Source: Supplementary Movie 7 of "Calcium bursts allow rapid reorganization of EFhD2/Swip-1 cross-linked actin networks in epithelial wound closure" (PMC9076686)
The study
The authors examine the EF-hand protein EFhD2/Swip-1 in Drosophila macrophages, in wounded pupal epidermis, in mouse melanoma cells and, with purified proteins, in its effect on actin filaments with and without calcium.

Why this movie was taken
It is the with-calcium part of a cell-free test of Drosophila Swip-1; a companion movie was made without calcium. Purified rabbit muscle actin monomers (1.5 µM, 10% labelled with ATTO488) polymerise in a coated flow chamber and are filmed by TIRF microscopy, which shows single filaments near the glass. White signal is labelled actin; Swip-1 itself is not labelled. Three panels, all with calcium (1 mM CaCl2 according to the methods): left, actin alone (control); middle, plus 0.1 µM Swip-1; right, plus 1 µM Swip-1. The printed clock (min:sec) runs from 00:00 to 05:00 over 301 frames, so about 1 s per frame. A scale bar is drawn at lower right; its length is not given in the text available (15 µm in sister movies).

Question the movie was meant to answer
In the presence of calcium, how do growing actin filaments behave and arrange themselves with different amounts of Swip-1, compared with actin alone?

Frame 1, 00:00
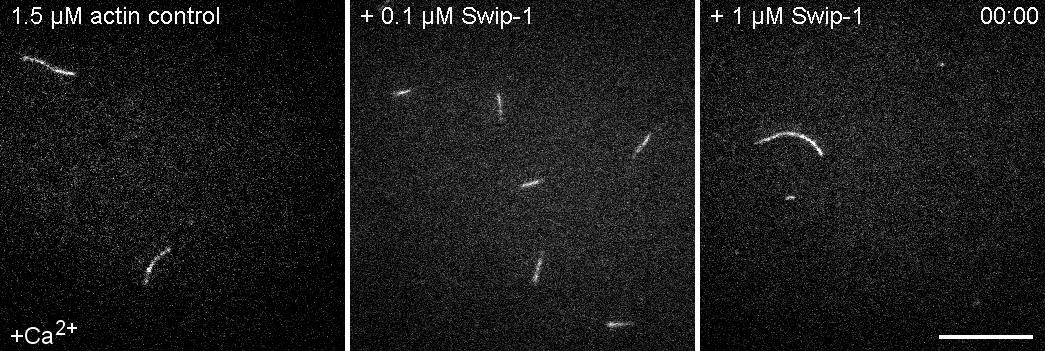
This is a minimal actin system with no cell around it. ATP-actin monomers nucleate slowly, then add to filament ends, mostly the fast-growing barbed end. From known rate constants, 1.5 µM actin should lengthen by very roughly 2 to 3 µm per minute, so five minutes gives ample growth and many filament encounters. The added variable is Swip-1, which carries two calcium-binding EF hands. EFhD2 proteins are known from other work to bind filaments and to self-associate through a coiled coil, so one complex could link two filaments. Calcium might alter the strength or lifetime of such links. The comparison can show whether calcium-loaded Swip-1 changes elongation, filament number or arrangement; being unlabelled, it can be read only through actin.

Polymerisation has just begun, and nucleation has already occurred in every panel. Actin alone has two well-separated filaments; 0.1 µM Swip-1 has six shorter ones, also apart and in varied directions. At 1 µM, one long, smoothly bent filament lies among a few tiny specks, probably new filaments. It looks rather bright, but one frame cannot tell a single filament from a tight pair. With so few filaments and possibly different start delays, these differences in number and length say little about Swip-1 yet.

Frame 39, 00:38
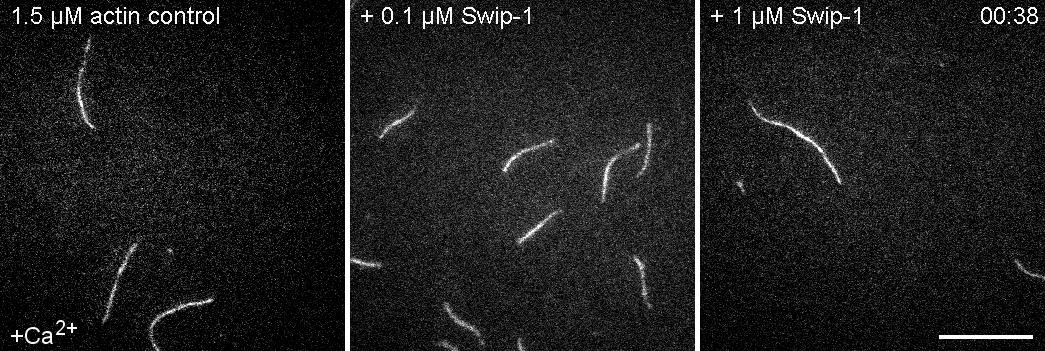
Filaments lengthen in all three panels, so calcium-loaded Swip-1 does not block subunit addition at either dose. The upper filament in the control and the long one at 1 µM each gain roughly half a scale bar, and the central one at 0.1 µM about a third. With so few filaments, I would not read these as rate differences. If the bar is 15 µm, growth is several times faster than my estimate, so absolute rates need caution.

The filaments also pivot and bend, as loosely held polymers do under thermal motion, which lets them meet. At 0.1 µM two neighbours come close by 00:13 and lie nearly parallel at about 00:25 to 00:32, yet splay apart again without zippering, so any links are too few or too brief to hold them. At 1 µM the long filament has met no long partner, leaving crosslinking untested.

The long hooked filament in the control appeared too quickly for growth alone, so it probably moved into the illuminated layer. The specks at 1 µM have barely grown, weakening my suggestion that they are new filaments.

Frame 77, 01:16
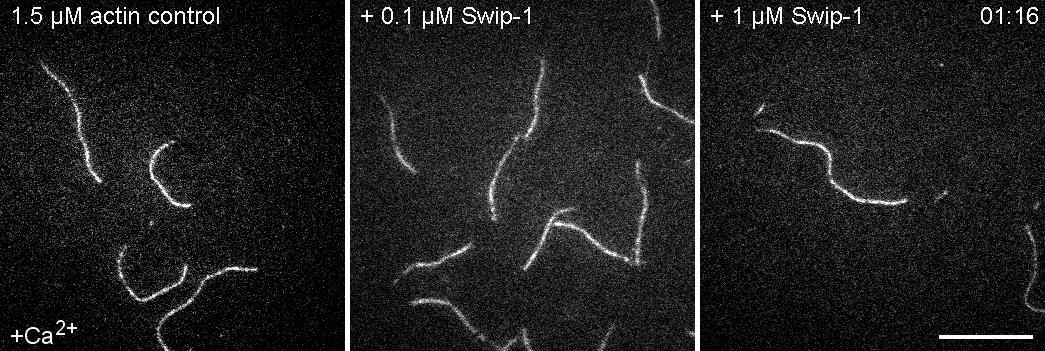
Elongation continues with calcium at both Swip-1 doses. The upper control filament and the long one at 1 µM each add about half a scale bar, and a trackable one at 0.1 µM about a third, much as before. Other long filaments, such as the curved one in the control, appear already grown, so they probably settled into the illuminated layer.

Growth and thermal swinging now bring neighbours together. At 0.1 µM, two filament ends meet by about 01:03 and still touch at 01:16 while the filaments change angle, and one of them also reaches a third filament's side. This could be a brief Swip-1 link, but no shared length zips up. Two control filaments also touch around 00:51 to 01:03 and then part, so contact alone is not crosslinking.

At 1 µM the long filament bends into a pronounced S, favouring a single filament or loose pair over a stiff bundle. It still has no long partner, so the high dose remains untested.

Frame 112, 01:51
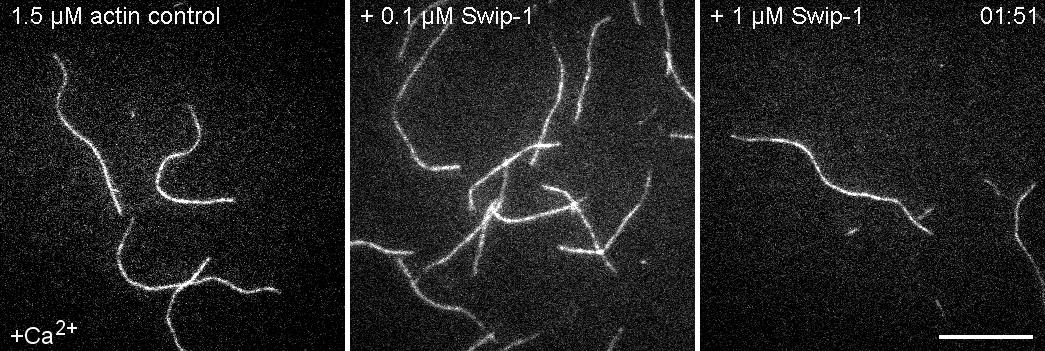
With calcium and 0.1 µM Swip-1, separate filaments are becoming a loosely jointed network. The two contacts I called possibly brief links persist from 01:16 to 01:51: the filaments swing about them while free ends lengthen past, turning end contacts into crossings. Such hinge-like joints would suit Swip-1 bridges that hold filaments together without fixing their angle, though actin alone cannot show where Swip-1 sits.

Side-by-side association also occurs but is reversible. Two upper filaments run closely parallel at 01:34, share a stem by 01:45 as a third joins them, then separate by 01:51. Any bonds may therefore break and re-form.

Control filaments touch and cross too, but form no comparable multi-filament network. Filaments have also entered the imaged layer at 0.1 µM, however, and this field now holds nearly twice the control's filament length, so more encounters are expected even without crosslinks. At 1 µM the long filament still elongates and meets only short filaments near its ends, so the higher dose remains barely tested.

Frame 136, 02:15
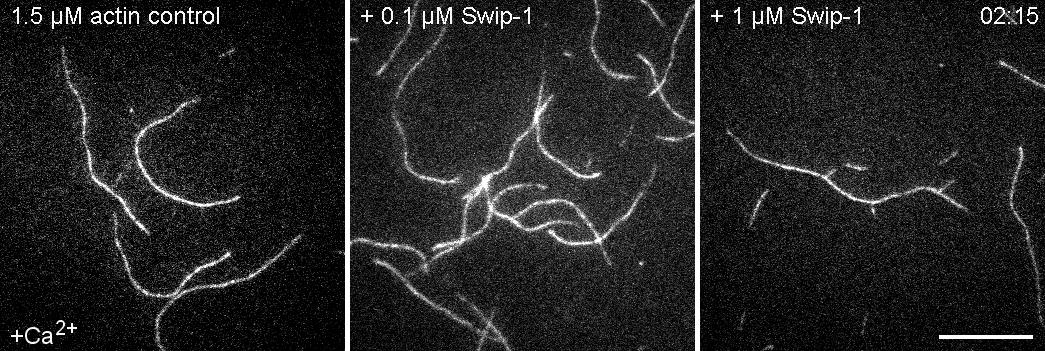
With calcium and 0.1 µM Swip-1, the filament network is rearranging while it holds together, as would happen if many weak links kept breaking and re-forming. The central filaments draw into a shared cluster with short side-by-side stretches by 02:03, then fan out again but stay connected. The upper joint holds until about 02:05, is open at 02:07 and has re-formed higher up the partner filament by 02:08. A neighbouring filament touches the cluster and is free again by 02:15, whereas the lower-right joint persists throughout. Joints with more Swip-1 bridges would probably last longer. Between joints the filaments still bow and grow, so no stiff bundle has formed.

Two control filaments also separate, cross again and briefly run side by side, so single contacts remain weak evidence. The multi-filament cluster is a larger difference, but the 0.1 µM field still holds nearly twice the control's filament length, so crowding alone could produce much of it.

At 1 µM, more short filaments appear, and by 02:15 some touch the long filament's side like small branches. With no branching factor listed, capture or chance overlap is likelier than true branching.

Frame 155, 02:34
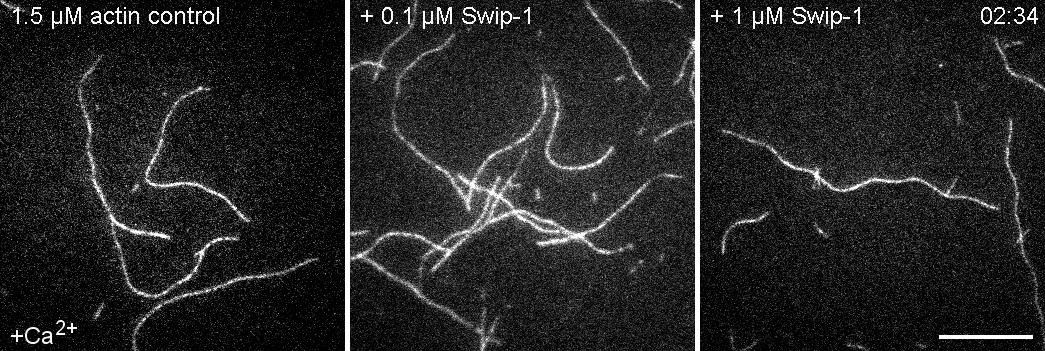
With calcium and 0.1 µM Swip-1, the filaments keep exchanging partners without losing the central network, so any links appear to turn over within seconds. The upper pair zips into a short stem at 02:18, is parted at 02:28, touches again at 02:31 and is open at 02:34. Two lower filaments of the cluster stay nearly parallel and close from about 02:21 to 02:31, then spread into crossing strands. The lower-right joint still holds, possibly through more bridges, though entanglement could also help.

At 1 µM, short filaments exchange on the long filament's side. The lower, middle one lifts off at 02:22 and 02:26, returns each time, then leaves at about 02:28 and stays away. Meanwhile a free short filament meets the tip of the left partner at 02:29 and is drawn down onto the same site by 02:33. The left and right partners hold their places but tilt to changing angles. Loose hinging, release and capture from solution all favour side binding, possibly by Swip-1, over rigid branching. The long filament's right end grows on past its attached partner, so this contact does not stop elongation.

In actin alone, the lower pair separates by 02:28, while the looped filament's other end meets the long filament at about 02:29 and remains against it.

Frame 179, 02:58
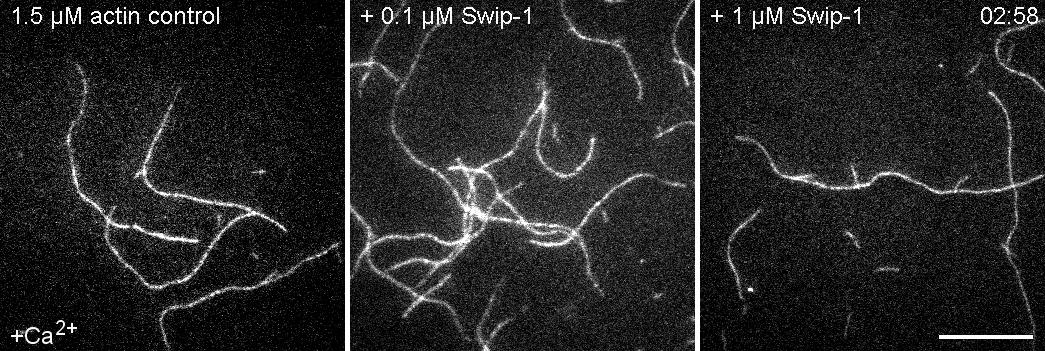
With calcium and 0.1 µM Swip-1, the filaments are tightening into a more interlaced but still flexible mesh. The upper pair, open at 02:34, rejoins by 02:38 and stays linked through 02:58 while the hooked filament keeps flexing. Central strands fold across one another into small loops, and the lower-right joint still holds. Swip-1 links that turn over could allow this, though crowding and entanglement would help.

At 1 µM, the long filament finally reaches a long partner around 02:38 to 02:42. It grows across it and on to the panel edge, so the contact does not stop elongation. The two remain crossed at a steep angle without zippering. Its short partners keep tilting. The right one holds its place, while the two that shared the left site separate from 02:44: one stays, and the other moves more than half a scale bar along the filament by 02:58, by sliding or by letting go and rebinding.

Contacts also last in actin alone. The crossing between the first long filament and the looped one holds throughout this interval, and a right-hand contact is present at most moments from 02:38. A lasting contact therefore does not by itself reveal a Swip-1 link.

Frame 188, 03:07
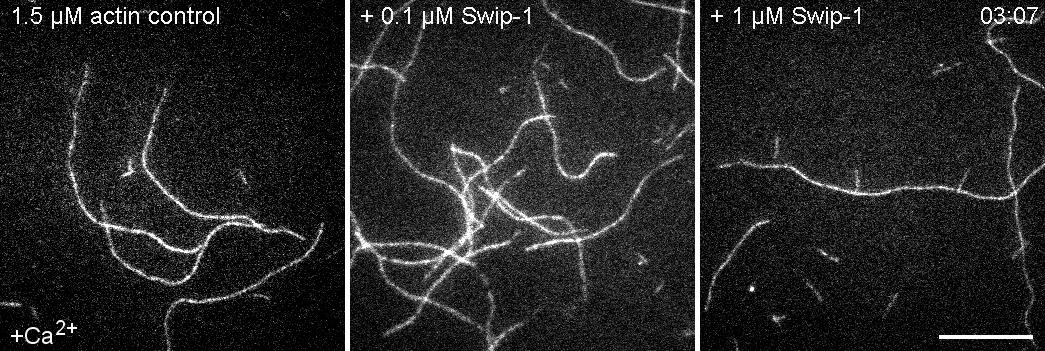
With calcium and 0.1 µM Swip-1, single strands let go and find new partners within seconds while the network as a whole holds. From 03:00 to 03:04 several strands converge on a bright node in the lower left of the cluster. By 03:06 the strand running from there to the lower-right joint has freed its far end and lies nearly parallel to a neighbour; at 03:07 the two are crossing again. The upper contact shifts down the hooked filament as the hook unfurls, so it slips or rebinds rather than staying fixed at one site. The lower-right joint persists. This fits short-lived Swip-1 bridges, although entanglement remains possible.

Actin alone now weakens my contrast further: one control filament's tip reaches its looped neighbour, whose other end lies along a third, giving three filaments in contact without Swip-1.

At 1 µM, the long filaments stay crossed steeply without zippering. The short partners keep roughly their positions while tilting, but the left one appears nearly detached at 03:07, again favouring reversible capture over branching.

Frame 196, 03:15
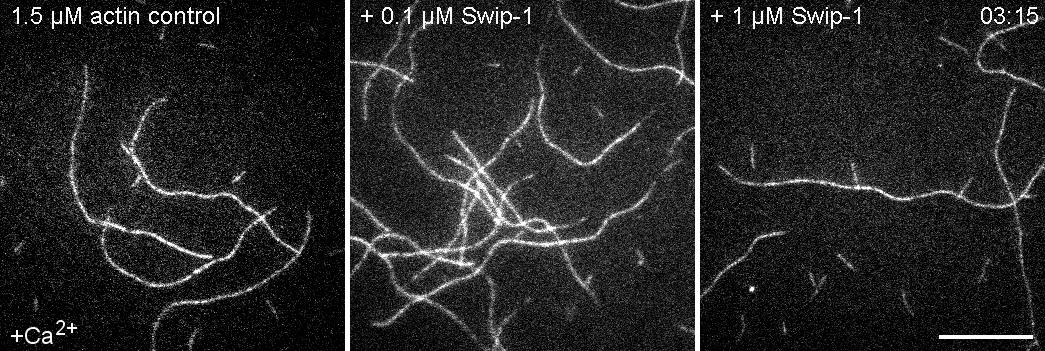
With calcium and 0.1 µM Swip-1, the cluster passes through another cycle of side-by-side association and release, and the network survives it. Central strands draw together along one diagonal from 03:10 to 03:14, then their upper tips, which had met at a shared apex, splay into separate, nearly parallel ends by 03:15. The upper contact opens by 03:10, and its two filaments lie close again at 03:14 to 03:15. Two free ends meet by 03:14 and form one continuous line at 03:15, through overlap or perhaps end-to-end annealing. The lower-right joint persists. Short-lived Swip-1 bridges fit this, since loose bundles form without locking.

At 1 µM, the middle and right short partners still swing about their attachments, whereas the left one touches around 03:10 and is off again by 03:15. A short control filament also stays against a long one from about 03:10, so my attribution of side capture to Swip-1 needs caution. Control filaments also keep several crossings, but in a sparser arrangement.

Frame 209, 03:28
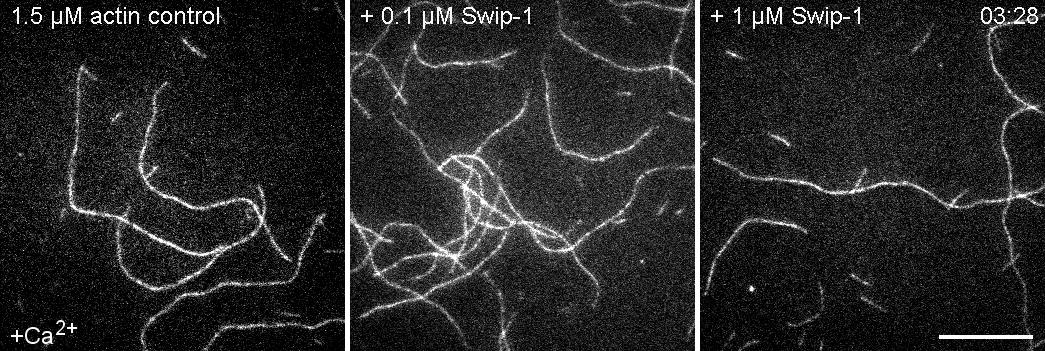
With calcium and 0.1 µM Swip-1, the central network closes up by bending and capturing loose ends. Straight strands arch from about 03:19, and one free tip swings across until it meets the long filament entering from the upper left at 03:26. That filament is kinked at the contact and the join remains at 03:28, so it probably bears some force, as a Swip-1 link could. The resulting curved loops show that the strands remain flexible. The hooked filament's upper contact, present around 03:17 to 03:19, is open again by 03:24. Another filament settles in above too quickly for growth alone, adding a new contact.

At 1 µM, the left short partner stays attached until about 03:24 and is gone by 03:26, while the middle and right ones hold, which supports reversible side capture. A second contact between long filaments forms near the edge, again without zippering.

Control filaments keep their crossings, and one long tip now lies along its looped neighbour, so side-by-side contact alone is not evidence of Swip-1.

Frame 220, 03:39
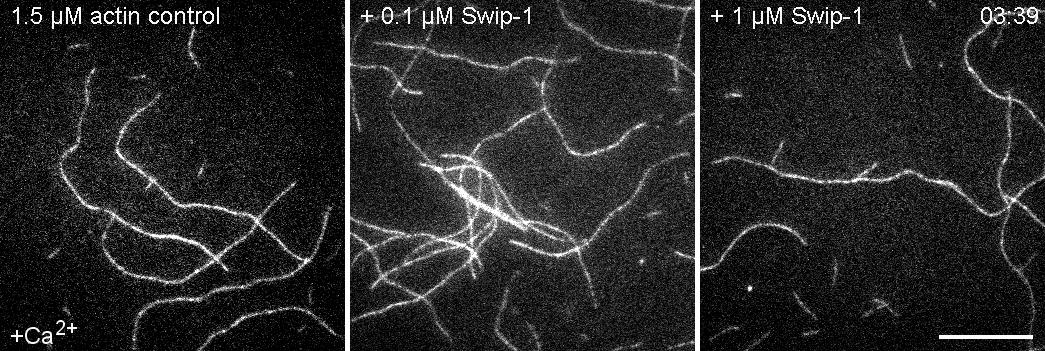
With calcium and 0.1 µM Swip-1, part of the tangled network sorts into a bundle. The arched strands seen at 03:28 draw together along one diagonal from about 03:32, and by 03:39 several share a straight, brighter stretch. This is the longest side-by-side alignment in the cluster so far. Many weak Swip-1 bridges along aligned filaments could together hold it, though earlier alignments came apart within seconds and its stability is untested. Neighbouring strands remain curved, and the lower-right joint persists. The hooked filament regains its contact with the cluster's upper strand by 03:39, while another long filament now reaches its top.

The control shows the opposite trend: the long tip that lay along its looped neighbour swings away and leaves simple crossings.

At 1 µM, the middle short partner lies almost flat along the long filament around 03:34, then tilts out again. A free short filament approaches and attaches by 03:39, as the right partner becomes indistinct. This supports capture over branching, but still no long bundle forms.

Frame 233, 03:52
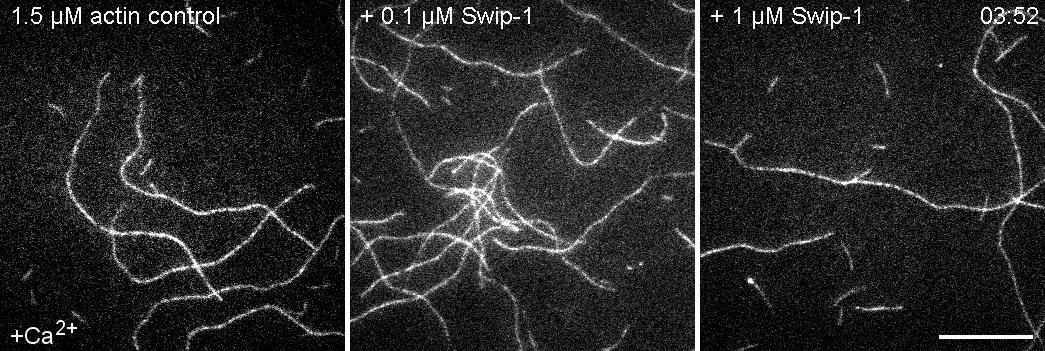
With calcium and 0.1 µM Swip-1, the bundle lasts longer than earlier alignments but still proves reversible. It loosens around 03:43, tightens again by 03:46 and stays recognisable to 03:50. By 03:52 its filaments have splayed into a compact tangle of curved, crossing strands. That suits many weak Swip-1 bridges that hold aligned filaments together, yet let them peel apart as bending and thermal motion break the links faster than they re-form. The network does not disperse: the lower-right joint holds, and the upper contact, open at 03:41 to 03:43, is restored by 03:46 and remains. Another filament arrives across the hooked filament by 03:48, too suddenly for growth alone.

At 1 µM, the left short partner is off by 03:43, and a short filament sits nearer the long filament's end by 03:50. The middle one lies nearly flat around 03:48 to 03:50, then tilts out, so side-by-side binding again fails to lock.

Control filaments mainly keep simple crossings, forming no comparable tangle.

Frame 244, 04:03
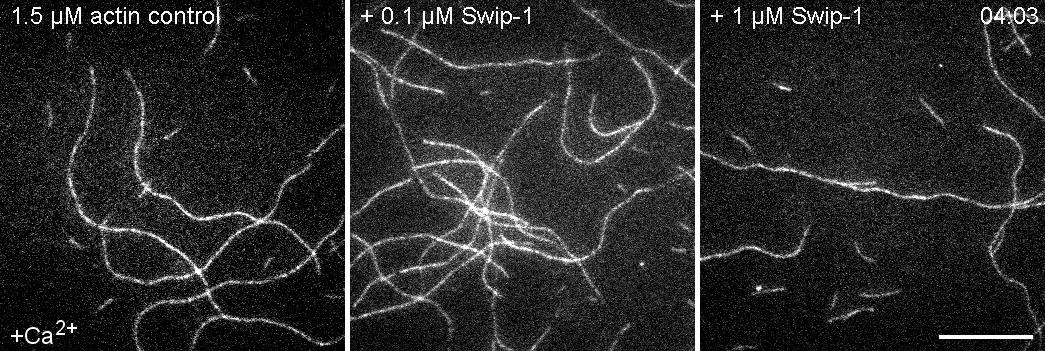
With calcium and 0.1 µM Swip-1, the tangle opens into strands radiating from a shared node, so the network again changes shape without dispersing. An arched strand frees its left tip by 03:54, then meets the neighbouring long filament again by 03:56. Strands converge on a bright central node through 04:01, with a short aligned stretch toward the still-held lower-right joint, and loosen by 04:03. Swip-1 bridges renewed within seconds could explain this, though entanglement may also hold the centre. The hooked filament keeps its upper contact until about 04:01, then lets go; since 03:56 its bend has stayed nested against a curved neighbour.

At 1 µM, the middle short partner alternates between lying flat and tilting, and is flat at 04:03, while the left one detaches. The long-filament contact near the edge releases by 03:56, but the steep crossing persists. The higher dose therefore still shows reversible association, not a locked bundle.

Control filaments lengthen and gain a crossing, but remain an open lattice.

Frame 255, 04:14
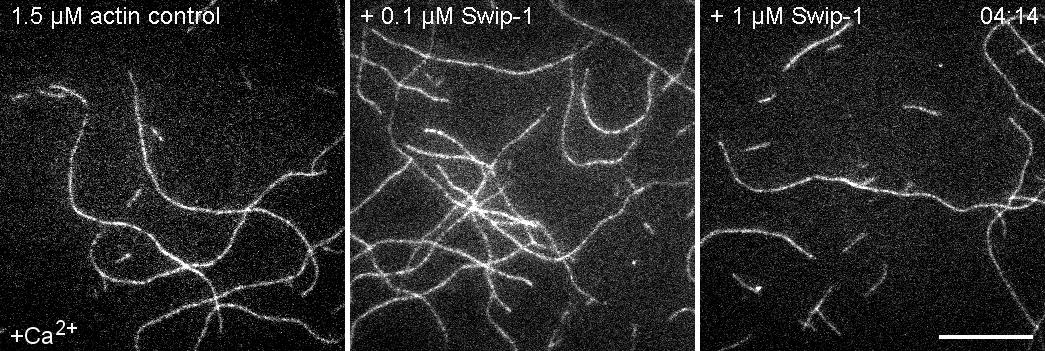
With calcium and 0.1 µM Swip-1, the network goes through another cycle of loosening and regathering around the same node. Strands spread apart at 04:05, gather again by 04:07 to 04:08, lie roughly side by side toward the lower-right joint at 04:10, and radiate from the node again by 04:14. A node that survives while its strands change angle fits many short-lived Swip-1 bridges, but dense entanglement could do the same. The nested bends near the hooked filament come apart by about 04:07, so even an extended contact can be undone.

At 1 µM, the long filament's left end swings free and curves upward by 04:10, while its middle short partner stays nearly flat until about 04:12. The left partner touches at 04:05 and soon separates; the steep crossing holds. A bright filament arrives above too quickly for growth alone and could be a tight pair.

Control filaments bend and keep their crossings, without a many-stranded node.

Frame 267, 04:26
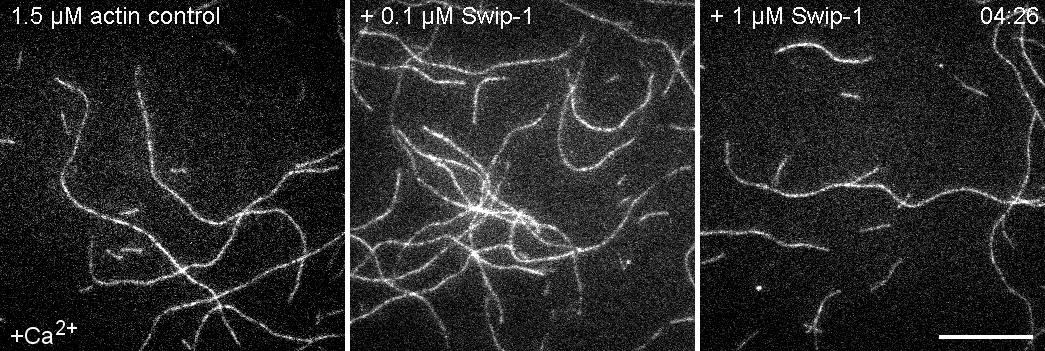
With calcium and 0.1 µM Swip-1, the node again gathers strands into a bundle and partly lets them go, suggesting local alignment limited by rapid link turnover. Strands line up through it at 04:16, open into a ring-like loop by 04:18, then draw into a tight, bright stretch toward the lower-right joint at 04:24 before loosening by 04:26. The long filament entering from the left stays kinked against the cluster for most of this time, but by 04:26 its tip is free, so even a contact that seemed to bear force is reversible. Entanglement could still help hold the centre.

At 1 µM, the middle short partner lies nearly flat at 04:22 to 04:24 and then tilts out, while another short filament attaches further left by 04:26. The bright newcomer bends readily, so if it is a pair, it is not a stiff one.

Short control filaments also touch a long one's side around 04:18 to 04:22 and leave, so brief side contact does not require Swip-1.

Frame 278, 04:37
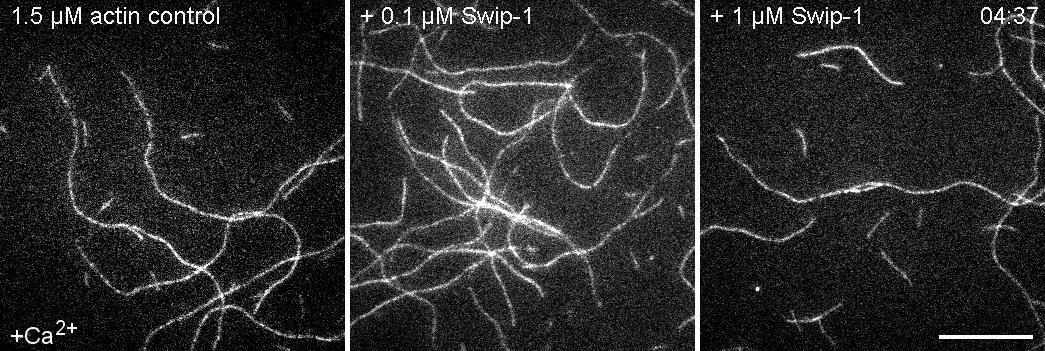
With calcium and 0.1 µM Swip-1, the network recruits another filament and links its upper and central parts more widely. A curved filament above the cluster settles into view from 04:28, too quickly for growth alone, and curls into a loop. By 04:35 its lower limb meets the cluster's upper strand, and by 04:37 its upper limb runs almost straight to a junction with the hooked filament, crossing a long neighbour on the way. That straightness suggests tension between two held points, as Swip-1 links could supply, though chance crossings are possible. Below, the bundle tightens at 04:30 and 04:33, frays at 04:35 and is straight and bright again at 04:37, so its links still turn over.

At 1 µM, the middle short partner stays flat or nearly so from 04:30, one of its longer side-by-side spells, while the left one is off by 04:28. Two short filaments below stay crossed while changing angle.

Control filaments keep an open lattice without a bundle.

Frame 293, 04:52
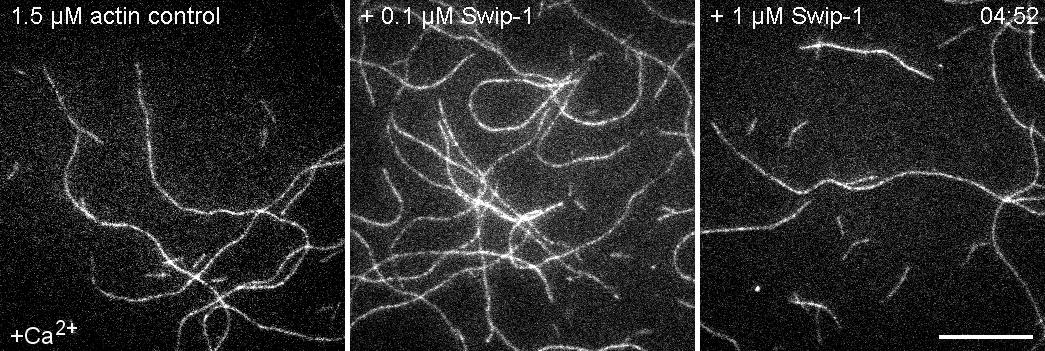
With calcium and 0.1 µM Swip-1, the bundle again holds for several seconds and then frays, as expected if many short-lived links share the load. Its strands stay tight until about 04:44, separate by 04:47 and cross openly at 04:50. By 04:52 a short bright stretch has re-formed at a new angle, while two upper strands draw close. The looped filament's upper limb goes slack by 04:40, so any tension I inferred was brief at most. Its lower limb then runs beside the strand leading to the hooked filament around 04:44, and by 04:52 both limbs cross there.

Actin alone now captures a short filament on a long one's side from 04:42 through 04:52. Such lasting, branch-like contact therefore does not require Swip-1, weakening my reading of the similar partners at 1 µM.

There, the middle partner tilts out at 04:42 to 04:44 and lies flat again by 04:50. A second long filament's tip reaches the main one by about 04:50, without zippering.

